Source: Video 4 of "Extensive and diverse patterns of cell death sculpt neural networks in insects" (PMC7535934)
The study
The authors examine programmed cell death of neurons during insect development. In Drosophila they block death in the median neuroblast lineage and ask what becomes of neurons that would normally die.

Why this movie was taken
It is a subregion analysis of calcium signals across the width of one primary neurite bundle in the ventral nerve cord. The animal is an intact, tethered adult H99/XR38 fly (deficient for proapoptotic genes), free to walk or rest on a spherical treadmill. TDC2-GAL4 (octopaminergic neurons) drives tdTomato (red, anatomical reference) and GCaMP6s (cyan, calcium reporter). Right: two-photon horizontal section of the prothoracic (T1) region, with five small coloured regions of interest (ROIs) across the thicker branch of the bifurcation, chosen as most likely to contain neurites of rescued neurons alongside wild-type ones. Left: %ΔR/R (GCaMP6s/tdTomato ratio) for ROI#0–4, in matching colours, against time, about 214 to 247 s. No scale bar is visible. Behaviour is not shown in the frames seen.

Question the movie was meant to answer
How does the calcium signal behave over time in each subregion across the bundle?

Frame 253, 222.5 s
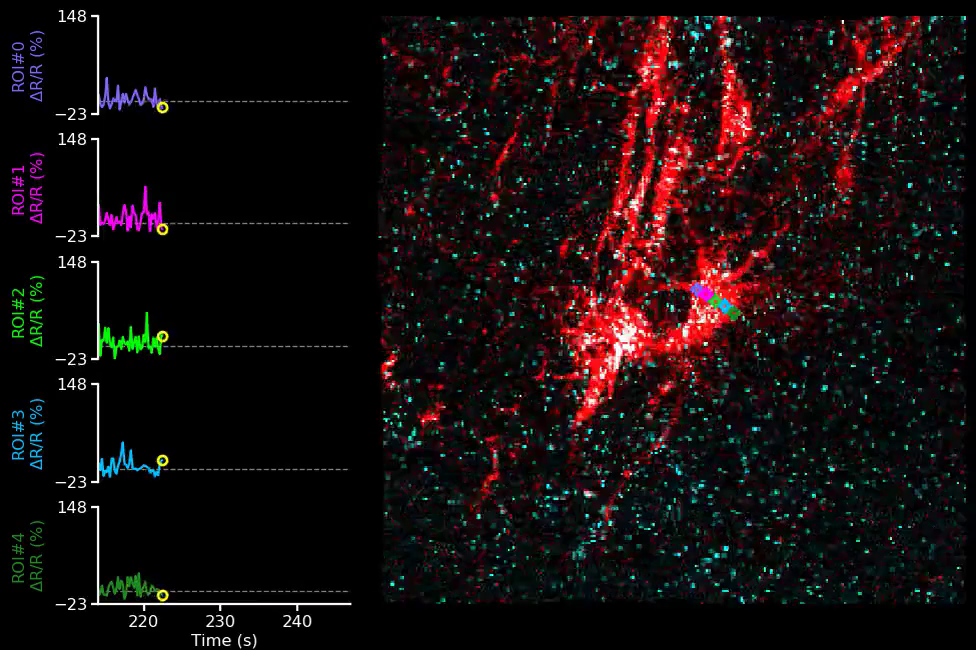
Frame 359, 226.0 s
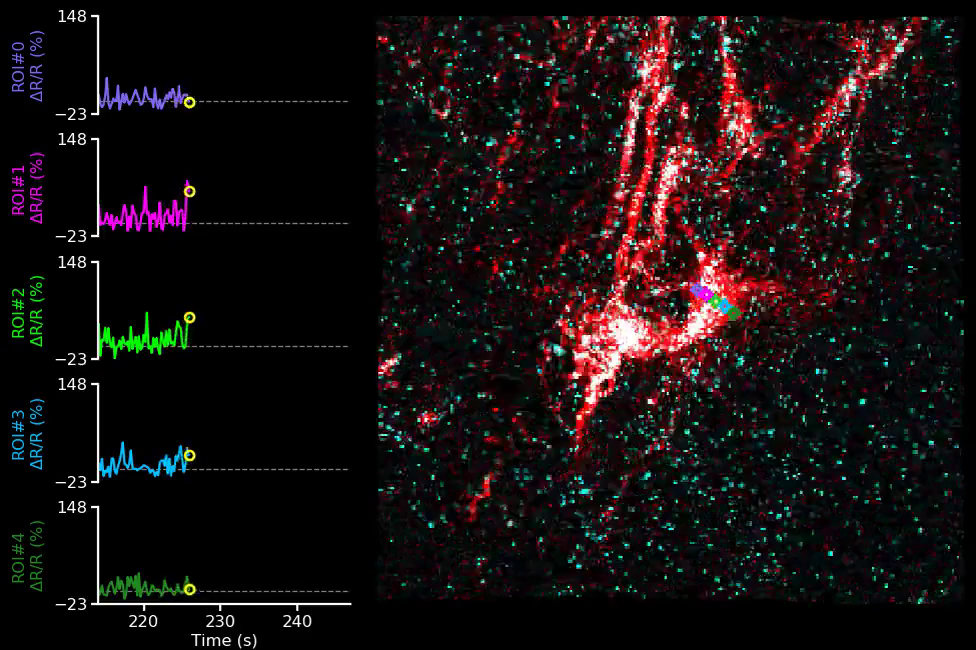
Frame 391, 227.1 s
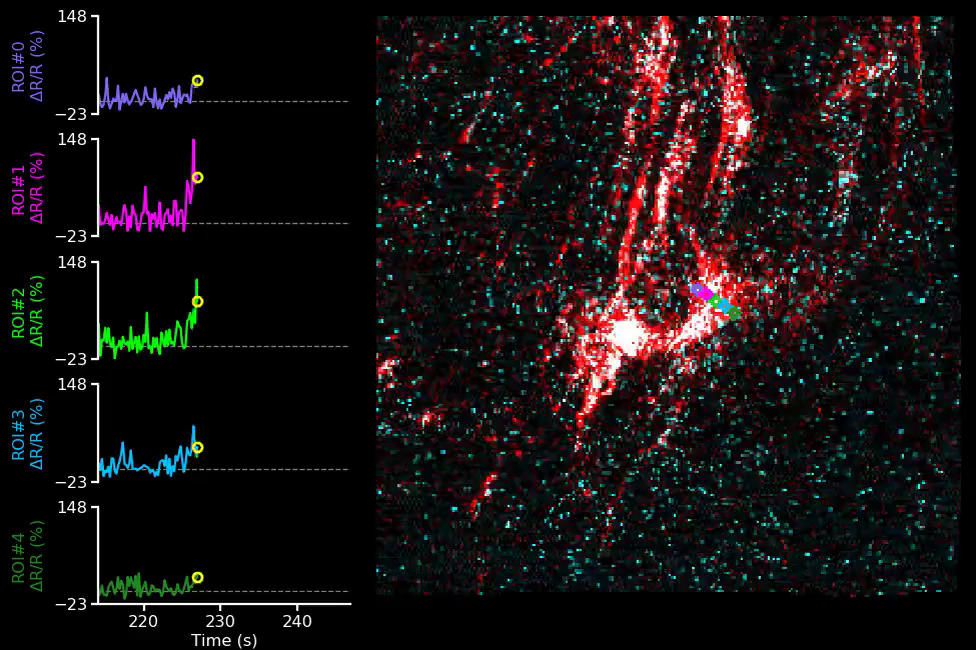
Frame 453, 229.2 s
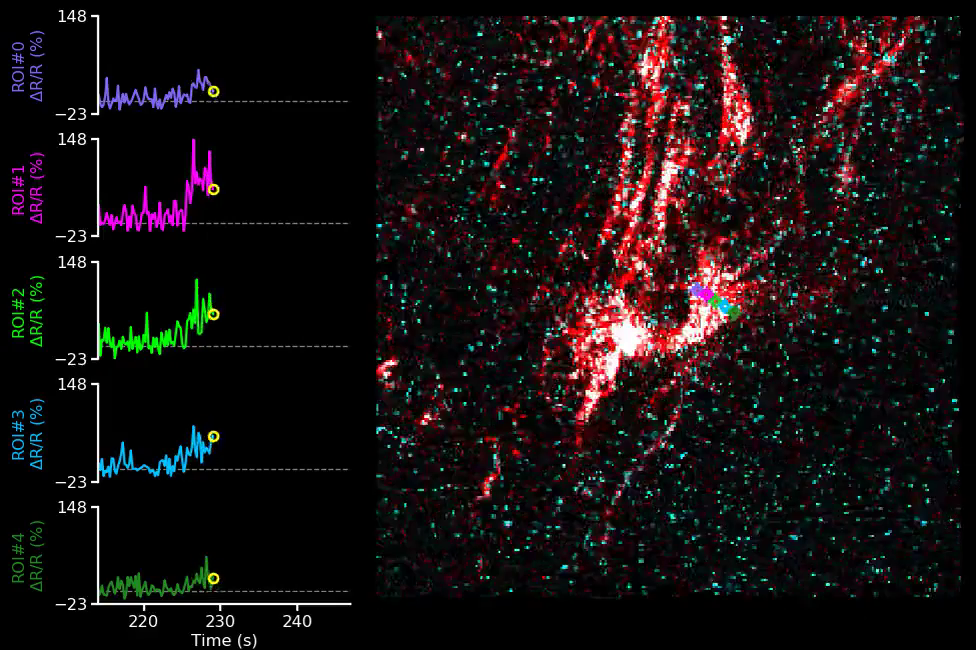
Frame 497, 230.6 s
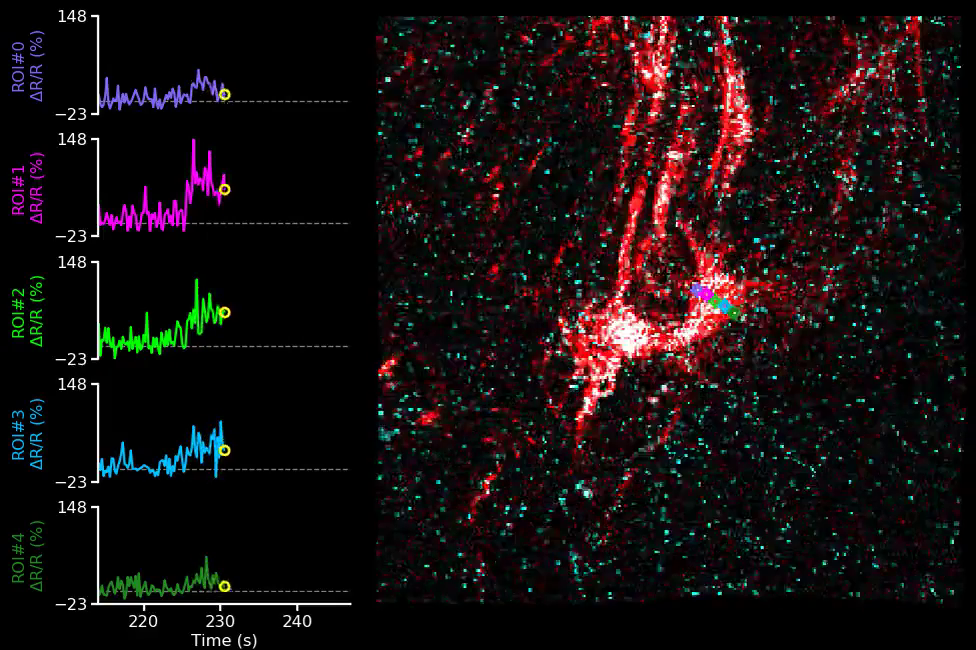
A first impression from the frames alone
Calcium rises about half a second before the tissue shifts. Seen: GCaMP6s relative to tdTomato begins rising near 225.5 s in several structures at once while the tdTomato pattern is still in its resting arrangement. Only at about 226.0 s does the side neurite fade and the tissue move. Known: GCaMP6s lags spiking, so firing would start even earlier. Inference: octopaminergic neurons, perhaps including rescued cells, may be recruited during preparation or initiation of movement, rather than only by feedback from it. Leg movement could still begin before the nerve cord visibly shifts, and this is one event.

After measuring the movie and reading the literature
Nerve-cord calcium rises as puff-evoked walking begins
In this one event the calcium signal rises about 0.4 seconds before the fly's nerve cord visibly shifts, but the paper's own plot shows a gas puff and ball movement starting just as calcium rises, so the shift is a late sign of movement and preparatory activity is not shown.

What could not be tested comes first: Video 4 has no leg video and no calcium-insensitive control, and its images are 0.21 s apart. The order of neurons and legs below about 0.2 s, and the cause of the activity, stay unknown.

The fly's octopaminergic neurons release a neuromodulator linked to walking. The first reader saw their calcium rise about half a second before the nerve cord moved and suggested recruitment in preparation for movement.

The pixel observation holds for this one event. The GCaMP-to-tdTomato ratio is at baseline at 225.34 s and 5 to 10 standard deviations up at 225.60 s, with red and background unchanged; the tissue pattern departs at 226.01 s. The lead is 0.41 s, two images. A small tissue dip at 224.9-225.1 s came earlier still.

The inference fails for this event because cord shift is not the start of movement. Figure 5 supplement 2B, the same event, shows a CO2 puff and ball rotation starting together at 225.45-225.5 s, between the last low and first high calcium image. Calcium does not precede the ball by half a second. Cord shift is a poor clock: it came about one second after ball onset in two of two later bouts and was absent in five of five small ball movements. The displayed images were also registered to remove motion.

In Video 2, with legs and puff visible, the calcium jump shared the sample of leg onset in five of six puff bouts and came later in one; tissue moved first in four of six. Calcium change did not correlate with movement one sample later (-0.008).

One measurement goes the other way. Before unpuffed movements in that fly, calcium was 3-4% higher over the last 0.9 s in nine of eleven cases (p about 0.02; weaker, p 0.115, at the loosest threshold by one of two tests), while zero of five puff onsets showed it. This is small, post hoc, from one fly, and unseen leg movement may explain it. It keeps the general idea alive without supporting it for the event reported.

The best account is puff-evoked movement with concurrent octopaminergic activity, which the authors already report. The method's authors said precedence could not be established; puffs can drive nerve-cord neurons directly; and in the brain a few regions lead walking only when it is spontaneous. Rescued and wild-type neurites cannot be separated. The decisive test is faster imaging around unpuffed walk onsets, with leg tracking and a control fluorophore.

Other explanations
1) Preparatory activity half a second ahead of movement in this event (first reader): contradicted by ball movement at 225.45-225.5 s (1 of 1 event) and by 0 of 6 leads in Video 2 puff bouts. About 3%.
2) Lead shorter than about 0.2 s, or drive by puff or descending command together with motor neurons: not excluded; GCaMP6s delay allows it (established knowledge); nothing in the data favours it over 3.
3) Feedback after the first leg movement: equally compatible, untested.
4) Motion or focus artefact in the ratio: unlikely at 225.60-225.80 s (red pattern, red level and background at resting values); no calcium-insensitive control exists. About 5%.
5) Air puff moving the preparation: could explain tissue displacement preceding leg onset in 4 of 6 Video 2 puff bouts; does not make a green-only rise in Video 4.
6) Small pre-movement rise or arousal before unpuffed movements (Video 2, 9 of 11): a weak hint for the reader's general idea, but 1 fly, effect below the 5.8% SD of stillness, several thresholds tried, unseen leg or abdomen movement possible, and similar rises occur with no ball walking (about 84 s). It is not what happens at 225.6 s.

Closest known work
PMC7535934 (source, opened): nearest; plots the same event with puff and ball, so the puff-locked calcium rise is not new. Differs only in not discussing cord shift or pre-movement activity.
PMC6197219 (opened, passages): the method; other neurons (MDN, MAN, A1); states it "cannot currently establish whether these signals precede these behaviors".
PMC10168698 (opened, passages): Tdc2 neurons in the brain active in walking; most regions start at or after onset, a few before and only in spontaneous walk. Nearest to the weak unpuffed hint; differs in being brain, not nerve cord.
PMC10076225 (opened, passages): puffs often elicit brief backward walking and some ascending neurons answer the puff itself: the same confound.
PMC6108493 (opened, passages): stick-insect octopaminergic DUM neurons have independent central drive when rhythm is evoked pharmacologically; no behaviour onset.
Left as new: only the untested possibility of a small nerve-cord rise before unpuffed movement.

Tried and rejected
Edge displacement of the warped image: flat at 225-227 s though it finds the large warp near 244.9 s, so uninformative for this onset. Moving CO2 marker in Video 2 caught only one puff; the drawn lines gave all six (22, 34, 102.5, 133, 176, 201 s). Gain and red-loss checks did not explain the rise. Tract threshold crossings at 238.3 and 239.0 s have no junction partner, treated as noise. First test of unpuffed onsets (p 0.0015) treated still samples as independent; replaced by circular-shift and leg-matched tests. Two of nine leg onsets (53.7, 148.0 s) had no large calcium jump at all. Tests that cannot be run here: leg video for Video 4, calcium-insensitive control, onset-aligned controls in wild type. Other searches: checks.

